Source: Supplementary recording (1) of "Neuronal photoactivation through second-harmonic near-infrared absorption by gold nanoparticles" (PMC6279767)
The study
The authors test whether gold nanoparticles, excited with a low-power femtosecond-pulsed near-infrared laser, can be used to stimulate cells optically, in mouse cortical neurons and in the small freshwater cnidarian Hydra vulgaris.

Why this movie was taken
It belongs to the first Hydra series. The animal is transgenic for the calcium indicator GCaMP6s in its epitheliomuscular cells (green, brighter when calcium rises). It was incubated overnight with streptavidin-coated gold nanoparticles, also injected into the gastric cavity; these are described without a fluorescent tag. It was sedated and held in 1% agarose between coverslips. While it was imaged, a 1040 nm laser scanned several consecutive spirals covering the body (about 100 µm diameter, about 1.2–1.5 s each, 20 mW on sample in the paper's example). Single green panel; imaging rate given as 1.54 frames per second with a 20x objective. No clock, scale bar or stimulus marker is visible in the first and last frames; whether playback keeps every acquired frame is not stated.

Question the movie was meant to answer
Does GCaMP fluorescence or the animal's body change during the recording, and if so, when and where?

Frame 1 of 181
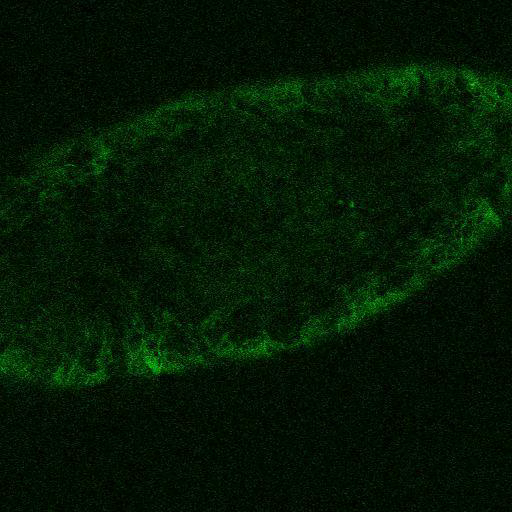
The body column of Hydra is a tube of two epithelial layers separated by mesoglea, and its epithelial cells are also its muscle. In other work, ectodermal cells carry fibres along the body axis that shorten the animal, while endodermal cells carry circumferential fibres that narrow it. Gap junctions and nerve nets let thousands of cells fire and contract together, with calcium entry linking excitation to force. The experiment asks whether near-infrared pulses on gold nanoparticles, probably by local heating or another membrane effect, can excite these cells, and whether excitation stays local or recruits the sheet.

At this moment the epithelium appears to be at rest. GCaMP6s is dim, and no cell or patch stands out as firing. The body wall is brightest along both flanks, probably because the optical section cuts edgewise through more labelled cytoplasm there, so this need not mean higher calcium. Dark pockets within the wall are probably vacuoles or unlabelled cells. The dim middle is probably the gastric cavity or out-of-focus wall. The column is broad and relaxed, as expected under sedation, with shallow folds along one flank. Two small bright specks inside cannot be identified: debris, autofluorescence or nanoparticle clusters are all possible. One frame cannot exclude slow calcium changes.

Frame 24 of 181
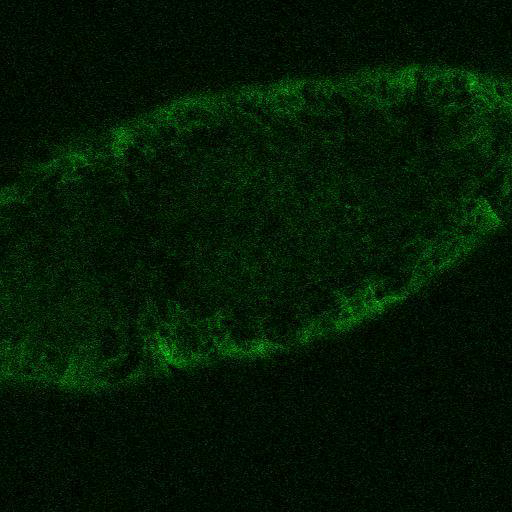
The column is slowly shortening along its axis, without a visible calcium wave. Wall landmarks in the half nearer the cut-off end creep steadily toward the opposite end, which hardly moves, so the upper flank loses about 7% of its length and the tissue is deforming rather than drifting as a whole. On the lower flank the wall tucks into a deeper notch beside the brightest patch, as expected if a slack epithelium buckles when its length falls. Weak ectodermal muscle tone, or relaxation after an earlier stretch, could drive this; slow pulling from beyond the view is also possible.

Two stimulation sweeps probably pass in this time. A dot marker accompanies stray light across the empty background in frames 19 to 21; the same faint brightening in frames 9 to 11 has no marker but lasts equally long, about 1.5 s. The animal brightens only by about the amount of that light and returns at once to its earlier level, so neither sweep excites the epithelium visibly. The creep is already under way before frame 9, so neither started it.

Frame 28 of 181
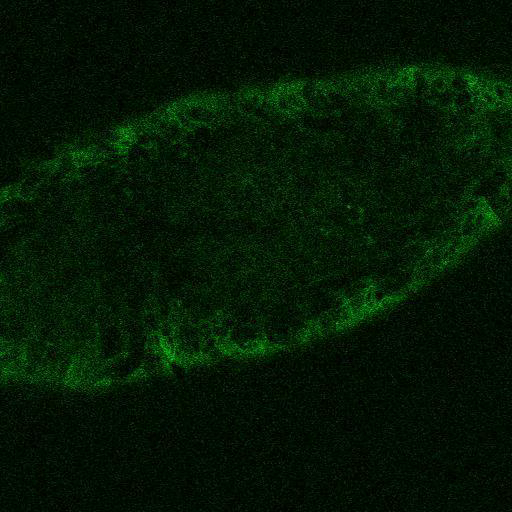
The epithelium still shows no calcium response, while the column's slow shortening carries on. Between frames 24 and 28 the wall landmarks nearer the cut-off end, including the bright knot on the upper flank and the notch opposite, shift slightly further toward the other end, which again hardly moves. This continues the earlier creep without a visible jump.

GCaMP6s in the flanks varies no more than its frame-to-frame flicker, and no bright patch spreads from cell to cell. In other work on Hydra, a contraction pulse lights up the ectoderm almost at once, and GCaMP6s decays slowly enough that such an event should be caught at this frame rate. So if the earlier dot did mark a pulse, it has not recruited the sheet some eight frames later; a weak or out-of-plane local response remains possible. Rounded dark pockets in the upper wall look crisper, probably vacuoles brought into the optical section as the tissue shifts.

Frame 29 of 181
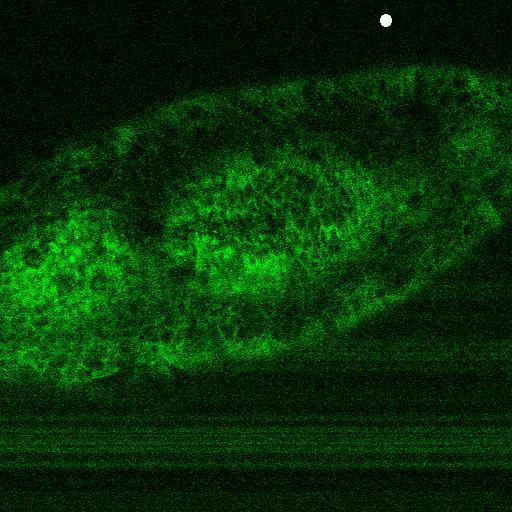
The epithelium changes abruptly within one frame: much of the dim middle of the column now shows bright, cellular GCaMP6s signal in two broad patches, one mid-column and a stronger one toward the cut-off end, with a fainter one at the opposite end. Rounded dark pockets, probably vacuoles, show that this is tissue, not cavity fluid. The marker has returned, and streaks crossing the empty background point to stray stimulation light, but uniform leakage cannot produce patches with cell-scale texture.

Two explanations compete. Calcium may have risen in epithelial cells facing the lens, quickly recruiting neighbours through gap junctions. Or the wall may have moved into focus, perhaps because muscle elsewhere contracted. The second is favoured by the flanks, which do not brighten, look softer above, and lose the sharp notch below; both may be happening. The outline barely moves, so no column-wide contraction is evident yet.

The rows are recorded from top to bottom, and the sweep's light begins only about halfway down this frame, while the mid-column patch is already bright in rows recorded up to about 0.1 s earlier. This sweep therefore probably did not start the rise. Spontaneous firing, or a late effect of the sweep that ended about 5 s before, fits better.

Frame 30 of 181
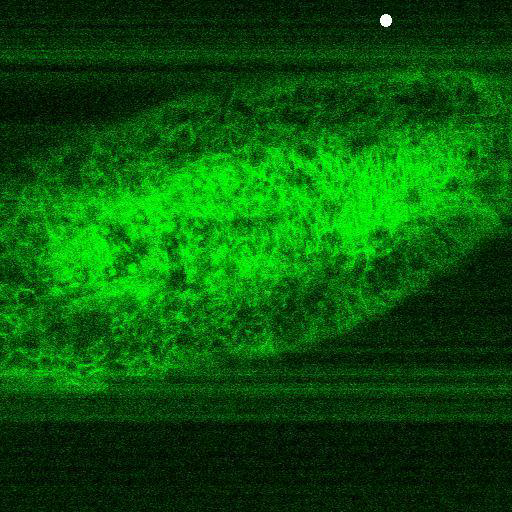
The epithelium's response has spread and strengthened: the two patches now form a nearly continuous band of bright GCaMP6s along the column, with the largest new gain toward the end opposite the cut-off one. This band outshines the resting wall even where it was cut edgewise, and adjacent empty background stays dark in many of the same rows. I now favour a real calcium rise, probably shared through gap junctions, over the focus change preferred earlier. Focus still contributes, since the vacuole pattern has been replaced and the flanks remain much dimmer.

In the newly bright end, fine parallel striations run across the body axis. They may be circumferential endodermal muscle fibres, or wrinkles from ectodermal shortening. The outline barely moves, so the wall is probably shifting within the agarose without yet shortening much. The marker and stray-light streaks persist, so this growth overlaps stimulation and the sweep could have boosted it, but the first patches came before the sweep's light. The streaks are also several times stronger than in the sweeps that met a dim animal, so the beam probably excites GCaMP6s itself as it crosses the active wall.

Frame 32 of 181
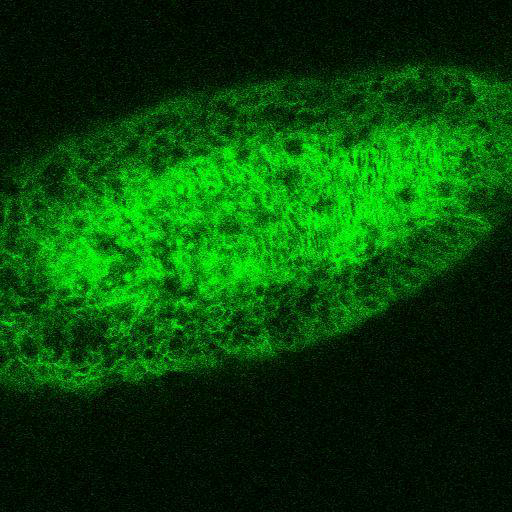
The epithelium stays activated and is now visibly contracting along its length. The marker and stray-light streaks vanish by frame 32, yet the bright GCaMP6s band persists, so it belongs to the tissue and not to leaking laser light. It has stopped expanding, and its brightest areas look slightly less saturated. Calcium has probably reached a plateau or begun a slow decline, although the indicator's own decay and small focus shifts blur the timing.

Vacuole-like pockets in the mid-column and at the end opposite the cut-off one move step by step toward the cut-off end, while the bright patch there barely shifts. This reverses the earlier creep, when that opposite end was nearly still, and suggests active shortening. The cross-axis striations grow clearer and extend into the mid-column, which favours wrinkling as ectodermal fibres shorten, though circumferential endodermal fibres remain possible. The column's width hardly changes, so shortening is still modest, probably resisted by the agarose.

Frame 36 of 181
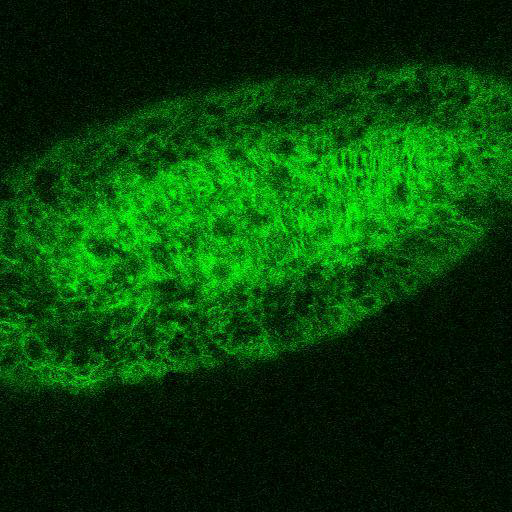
The epithelium is now probably clearing calcium while it goes on shortening. GCaMP6s fades steadily along the bright band from frame 32 to 36, most clearly in the patch nearest the cut-off end, where saturated signal gives way to visible cell texture. The same vacuole-like pockets stay recognisable and the flanks hardly dim, so loss of focus or general bleaching explains this poorly; that strengthens the case for a real calcium rise. The band loses only about an eighth of its excess signal in 2.6 s. That is slow even for this indicator, so calcium itself probably stays high and falls gradually.

Pockets at the end opposite the cut-off one keep moving toward it, while those near the cut-off end edge slightly the other way, so the band shortens by a further 3 to 4%, at a falling rate. The outline holds. The cross-axis striations persist, looking coarser where they are strongest. Contraction that continues while calcium slowly falls fits tension building against the agarose, and it favours wrinkles as the source of the striations, though endodermal fibres are still not excluded.

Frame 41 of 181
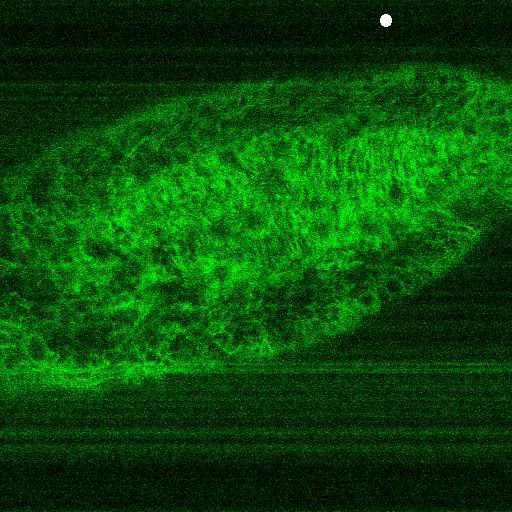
The epithelium keeps clearing calcium and has not visibly answered the renewed stimulation. GCaMP6s falls gradually along the whole band from frame 36 to 39, most clearly toward the cut-off end, yet stays well above rest. In frame 39 stray light begins abruptly low in the image, below the animal, and continues through the marked frames 40 and 41, dimming but still present in the last rows of 41. That fits row-by-row recording from top to bottom, so the sweep has so far lasted about 1.4 s.

During this sweep no new patch ignites or spreads; the brighter lower flank in frame 41 shares its rows with background streaks. The cells may be refractory, the stimulus subthreshold, or the response delayed, and leftover fluorescence could hide a small rise. The band still shortens by another 2 to 3%, as its far end moves toward the cut-off end while that end stays put, but ever more slowly. This looks like the tail of the first contraction rather than renewed tension.

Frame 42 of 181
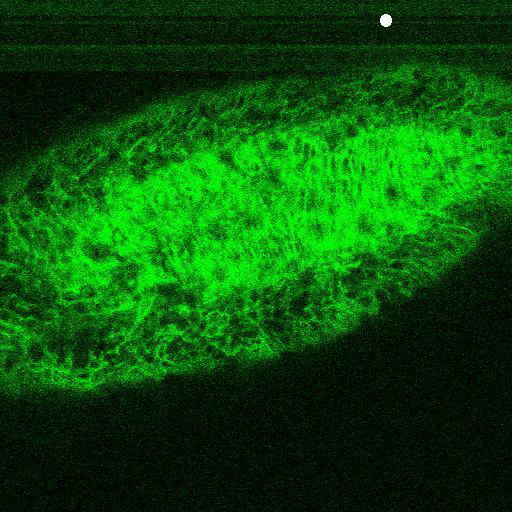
The epithelium fires again: GCaMP6s jumps within one frame along the whole existing band, from the cut-off end to the opposite end, with no resolvable wavefront. Stray light ends above the animal, so the tissue rows are free of it. The same vacuole-like pockets remain in place, so calcium is the main explanation, although crisper cell outlines along the lower flank hint at a small focus shift. Near-simultaneous recruitment fits spikes shared through gap junctions; in other work, a touch raises calcium body-wide within 0.1 to 0.2 s, too fast for calcium diffusion (PMC8324302).

This rules out a lasting refractory state. The rise falls between the last 0.3 s of the 1.5 s sweep and just after its end, more than a second after the light began, which allows laser triggering but not a prompt response. Spontaneous Hydra contractions can also recur 2 to 7 s apart within bursts (PMC8144215), so a second rise about 8 s after the first, which began before its own sweep, may equally be the next contraction pulse.

The band slips slightly toward the cut-off end, more at its far end, so shortening is just picking up again while the outline holds.

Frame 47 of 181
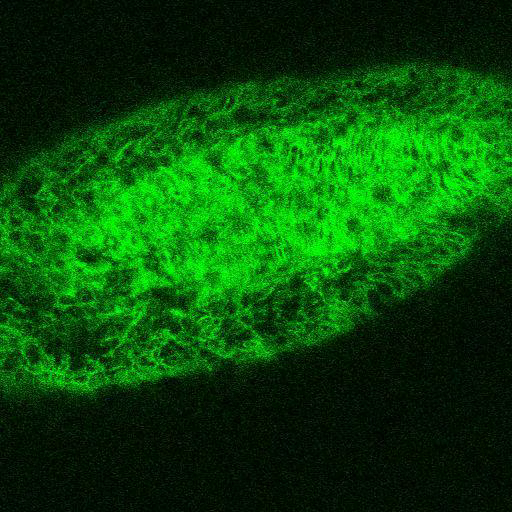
The epithelium now turns its second calcium rise into a small renewed contraction, then begins clearing the calcium. Stimulation light is gone from frame 43, yet the whole band stays bright through about frame 44, so the rise belongs to the tissue. GCaMP6s then fades gently by frame 47, still far above rest, so calcium is probably being removed slowly.

The vacuole-like pockets in the mid-column and at the end opposite the cut-off one shift toward the cut-off end, while landmarks nearer that end move less, so the band shortens by about 2%. The cross-axis striations there become coarser and reach further outward. Shortening with wrinkling, after the calcium rise, again favours longitudinal ectodermal fibres, although drift, focus change and endodermal fibres are not excluded. The outline barely changes, probably because sedation and agarose limit the movement.

No new patch ignites during these roughly 3 s. That supports laser triggering of the second rise only weakly, since the first began before its sweep and spontaneous pulses can be spaced more widely than this.

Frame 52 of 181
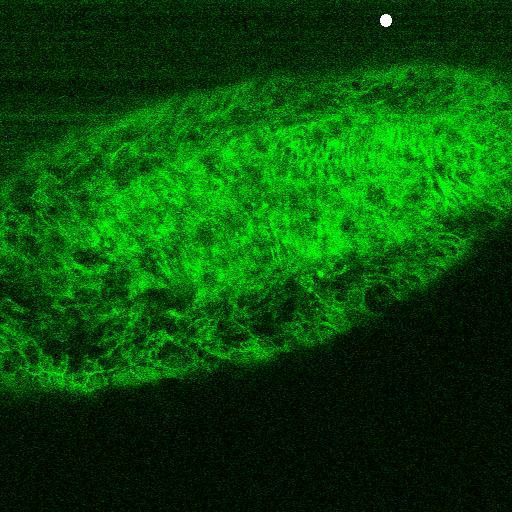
The epithelium is still clearing calcium from its second rise and has not yet visibly answered a fifth sweep, counting the two that passed without effect before the first rise. GCaMP6s fades along the band from frame 47 to 49, exposing more cell texture mid-column and toward the cut-off end, as expected while calcium slowly falls.

The apparent brightening in frames 50 and 51 coincides with streaks across the empty background, so it is probably stray stimulation light. Once that light ends in the upper part of frame 52, the mid-column is dimmer than in frame 49, with no newly active patch. This sweep lasted about 1.5 s, like the others. The second rise also appeared only near the end of its sweep or just after it, so a delayed response remains possible; refractory or subthreshold cells would also fit.

The whole wall slides slowly toward the cut-off end, a little further at the opposite end, so the band gains about 1% more shortening: the fading tail of the second contraction rather than a new one. The outline barely moves, and the cross-axis striations persist near the opposite end, probably as wrinkles held by remaining tension or the agarose.

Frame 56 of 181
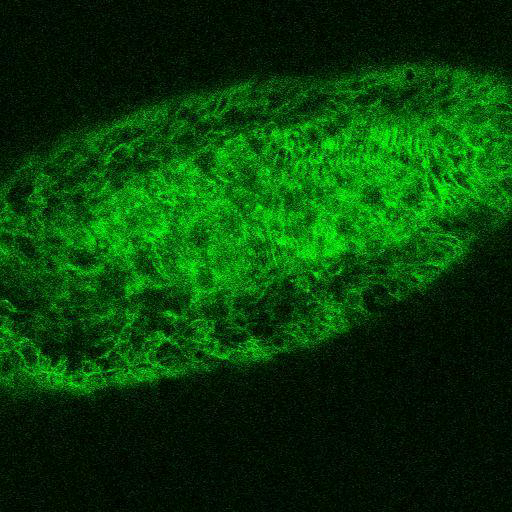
The epithelium did not visibly answer the fifth sweep: calcium keeps clearing, and shortening has come to an end. Stray light is gone from frame 53. Part of the drop in brightness since frame 52, especially along the upper flank, is therefore the end of that light. From frame 53 to 56, however, GCaMP6s in the band still fades gently, exposing more cell texture mid-column, as expected from slow calcium removal.

About 2.6 s after the sweep, no patch ignites or spreads. This makes the delayed response considered earlier unlikely, at least with the second rise's short lag. Stimulation and firing are therefore not matched one to one. The cells may be partly refractory, or the sweep subthreshold; spontaneous timing of the earlier rises also becomes more plausible.

The outline holds, but the vacuole-like pockets along the whole band slide together toward the cut-off end, with almost no change in their spacing, so contraction has given way to drift or the first hint of relaxation. The cross-axis striations stand out as the glow recedes, so wrinkles probably outlast the calcium signal, held by residual tension or the agarose.

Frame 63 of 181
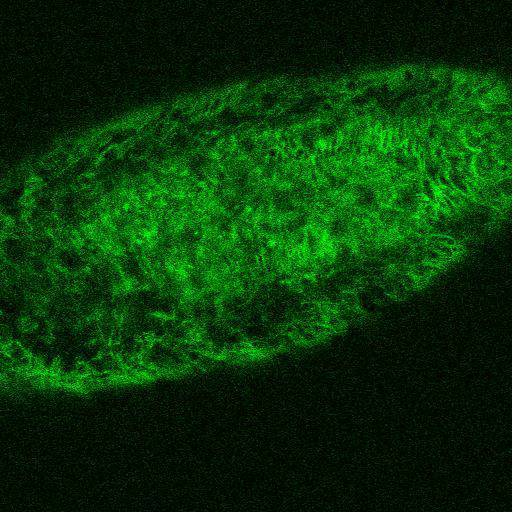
The epithelium keeps clearing calcium and starts to relax, without visibly answering a sixth sweep. GCaMP6s fades gently through frame 59. Frames 60 to 62 look brighter in part, but the empty background brightens too, and frame 63, free of that light, is dimmer than frame 59 along the band, with no newly active patch. A response with the second rise's lag should probably be visible by now; a slightly later one remains possible. Two sweeps in a row have now failed, as did the two before the first rise. Partial refractoriness, fatigue or a subthreshold dose would fit, and spontaneous firing remains a live alternative for both rises.

Wall landmarks in the mid-column and lower flank creep slowly toward the cut-off end, more so nearer that end, while the opposite end hardly moves. This gradient re-lengthens the band by 2 to 3%, as expected when muscle tension falls. The cross-axis striations weaken as well, though dimming and a small focus shift, seen in the changed flank texture, could contribute.

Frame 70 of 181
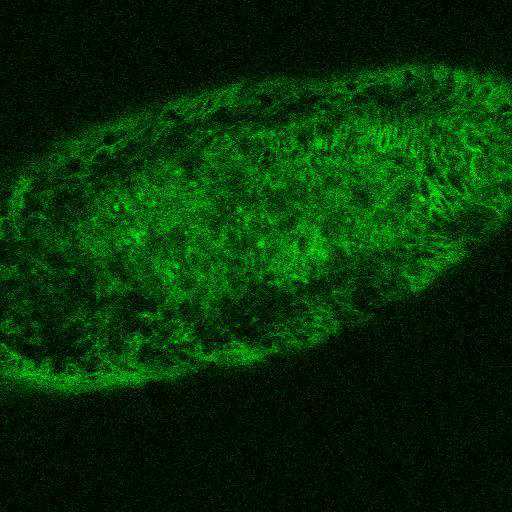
The epithelium continues to clear calcium and relax, and the sixth sweep now counts as a failure. GCaMP6s fades gradually along the band from frame 63 to 70, still well above its original resting level, and no patch ignites in about 5 s after that sweep. The background stays free of stray light, so this decline is easier to read than the last; focus and bleaching may still contribute. Four of the six sweeps so far have drawn no response, and the first rise began before its own sweep, so laser triggering is at best unreliable here.

The column keeps re-lengthening, by a further 3 to 4%: the upper-flank knot and mid-column landmarks creep toward the cut-off end, while the opposite end barely moves. The steady, graded motion fits falling ectodermal tension and elastic recoil of the mesoglea. The striations remain clear at the nearly still end, so their earlier weakening was probably dimming or focus. Those wrinkles, or possibly endodermal fibres, persist where the wall stretches least.

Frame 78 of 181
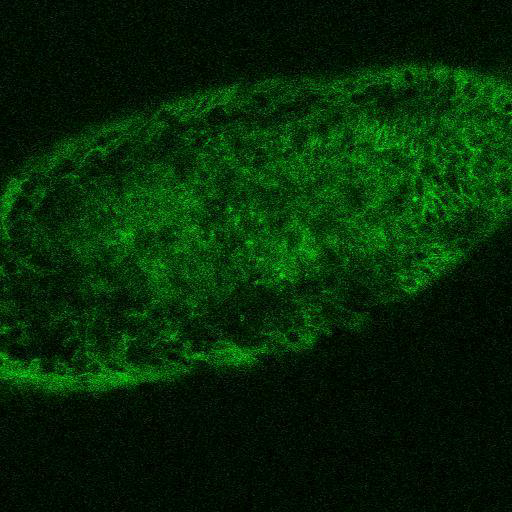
The epithelium keeps clearing calcium and relaxing, and a seventh sweep has not visibly restarted it. Stray light starts high in frame 71 and stops about halfway down frame 73, a sweep of roughly 1.5 s. Once it ends, GCaMP6s is dimmer than in frame 70 and keeps fading to frame 78, mostly across the middle of the column, while the lower flank holds up better. About 3 s later no patch has ignited. Three sweeps in a row have now failed even though calcium has fallen, so leftover fluorescence is less likely to hide a response. Fatigue, a subthreshold dose or spontaneous earlier rises remain possible.

The column continues to creep toward its cut-off end and re-lengthens by about 3%. The upper-flank knot and mid-column specks move most, but the striated wall near the opposite end now follows more slowly, though its flank is nearly still. The striations also become shorter and fainter, suggesting that wrinkles there are beginning to slacken, although dimming or focus could contribute.

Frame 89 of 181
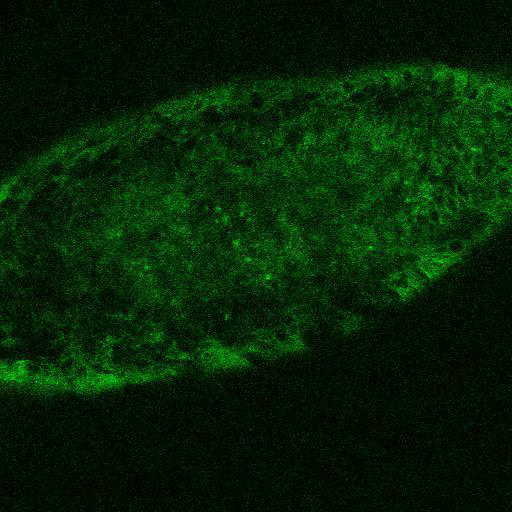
The epithelium is still clearing calcium and relaxing, and an eighth sweep, from the bottom of frame 81 into the upper part of frame 84, has not visibly restarted it. The brightening then covers the empty background too, so it is stray light. By frame 85 the mid-column is dimmer than in frame 80, and no patch ignites through frame 89, about 3 to 4 s after the sweep. Four sweeps in a row have now failed, which makes a brief refractory period a poor explanation. Fatigue, a subthreshold dose or spontaneous earlier rises remain possible.

The lower flank holds its brightness better than the mid-column, so uniform bleaching is not enough to explain the fading. Small mid-column specks also persist as their surroundings dim, so they probably do not follow calcium; their identity is unknown.

The wall keeps moving toward the cut-off end. The lower flank near that end keeps pace with the mid-column specks, while the flank near the opposite end moves less than half as far, so the column is still re-lengthening, by about 2%. The cross-axis striations break up into rounded cellular texture, consistent with slackening wrinkles, although focus may contribute.

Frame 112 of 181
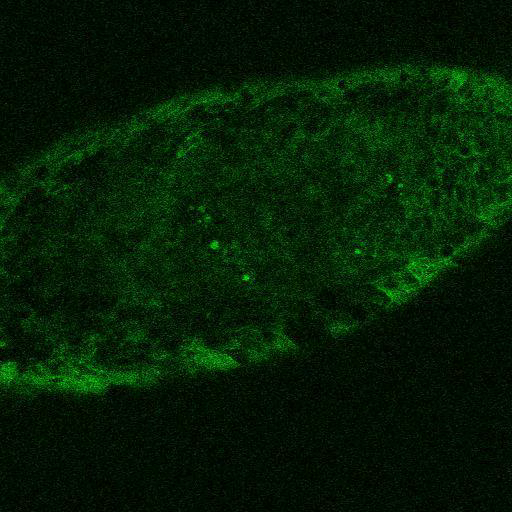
The epithelium approaches its resting calcium pattern, without any sheet-wide firing, while the column keeps relaxing. GCaMP6s fades smoothly across the middle over roughly 15 s, leaving the flanks brightest again, as before the first rise, although the mid-column is still distinctly brighter than at the start. The whole decline since the second rise follows a time course of about 20 s, far slower than the indicator's own decay, so slow calcium removal is likelier than indicator lag; focus and bleaching may contribute. No further sweep passes in this time.

A small elongated structure beneath the upper flank brightens within about two frames after frame 97, peaks by about frame 102, then fades over the next 10 s or so while moving with the wall. This fast rise and slow fall suits a calcium transient in one or a few cells, though tissue crossing the focal plane is possible. It recruits no neighbours.

Mid-column specks creep steadily toward the cut-off end, further than the lower flank and more than twice as far as a speck nearer the opposite end, so re-lengthening continues with some sliding. The specks stay bright as the surrounding signal falls, again arguing that they do not report calcium.

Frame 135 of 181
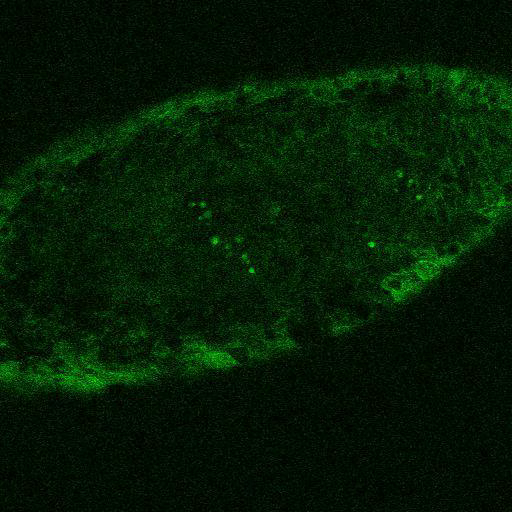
The epithelium shows no new firing, but the motion inside the column has reversed. Over roughly 15 s, GCaMP6s fades a little further across the middle while the flanks hold, so calcium is probably settling near rest, with focus and bleaching as possible contributors. No stray light appears in the sampled frames.

Until about frame 123 the specks still creep toward the cut-off end. They then turn back, speeding up through frame 135; those nearer the opposite end travel about twice as far as those mid-column. This widens their spacing by nearly a tenth, so the tissue carrying them may be stretching toward that end. Continued re-lengthening, or pull from muscle outside the view, could do this without a local calcium rise.

The outline and most of the flanks barely move, so whole-animal drift explains this poorly. New specks also appear beside the old ones, suggesting a focus shift. The specks may lie on the inner wall or in the gastric cavity, which makes them a less certain guide to muscle length than earlier notes assumed.

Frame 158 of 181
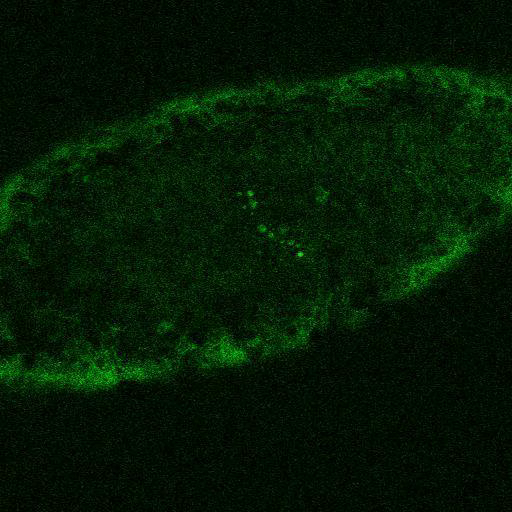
The epithelium stays near resting calcium while the wall and the tissue inside the column slide together toward the end opposite the cut-off one. GCaMP6s barely changes over about 15 s: no patch ignites or spreads, and no stimulation light appears, so this motion needs no visible calcium event here.

The mid-column specks move steadily, keeping their pattern and their spacing to a faint cell-sized patch beside them. That suggests a shared attachment, probably to inner wall tissue, though cohesive gut contents remain possible. Specks nearer the opposite end move about as far before dimming out around frames 150 to 154, probably by leaving focus, so the stretching seen earlier has ended.

The outline holds, but landmarks within the upper flank travel along it about two-thirds as far as the specks near the cut-off end and only half that near the opposite end. This flank therefore shortens by about 5%, much as the column did before the first rise. The lower flank follows more uniformly, about a third as far as the specks. Shortening on one side plus sliding fits slow muscle tone, though pull from outside the view or passive settling could also drive it.

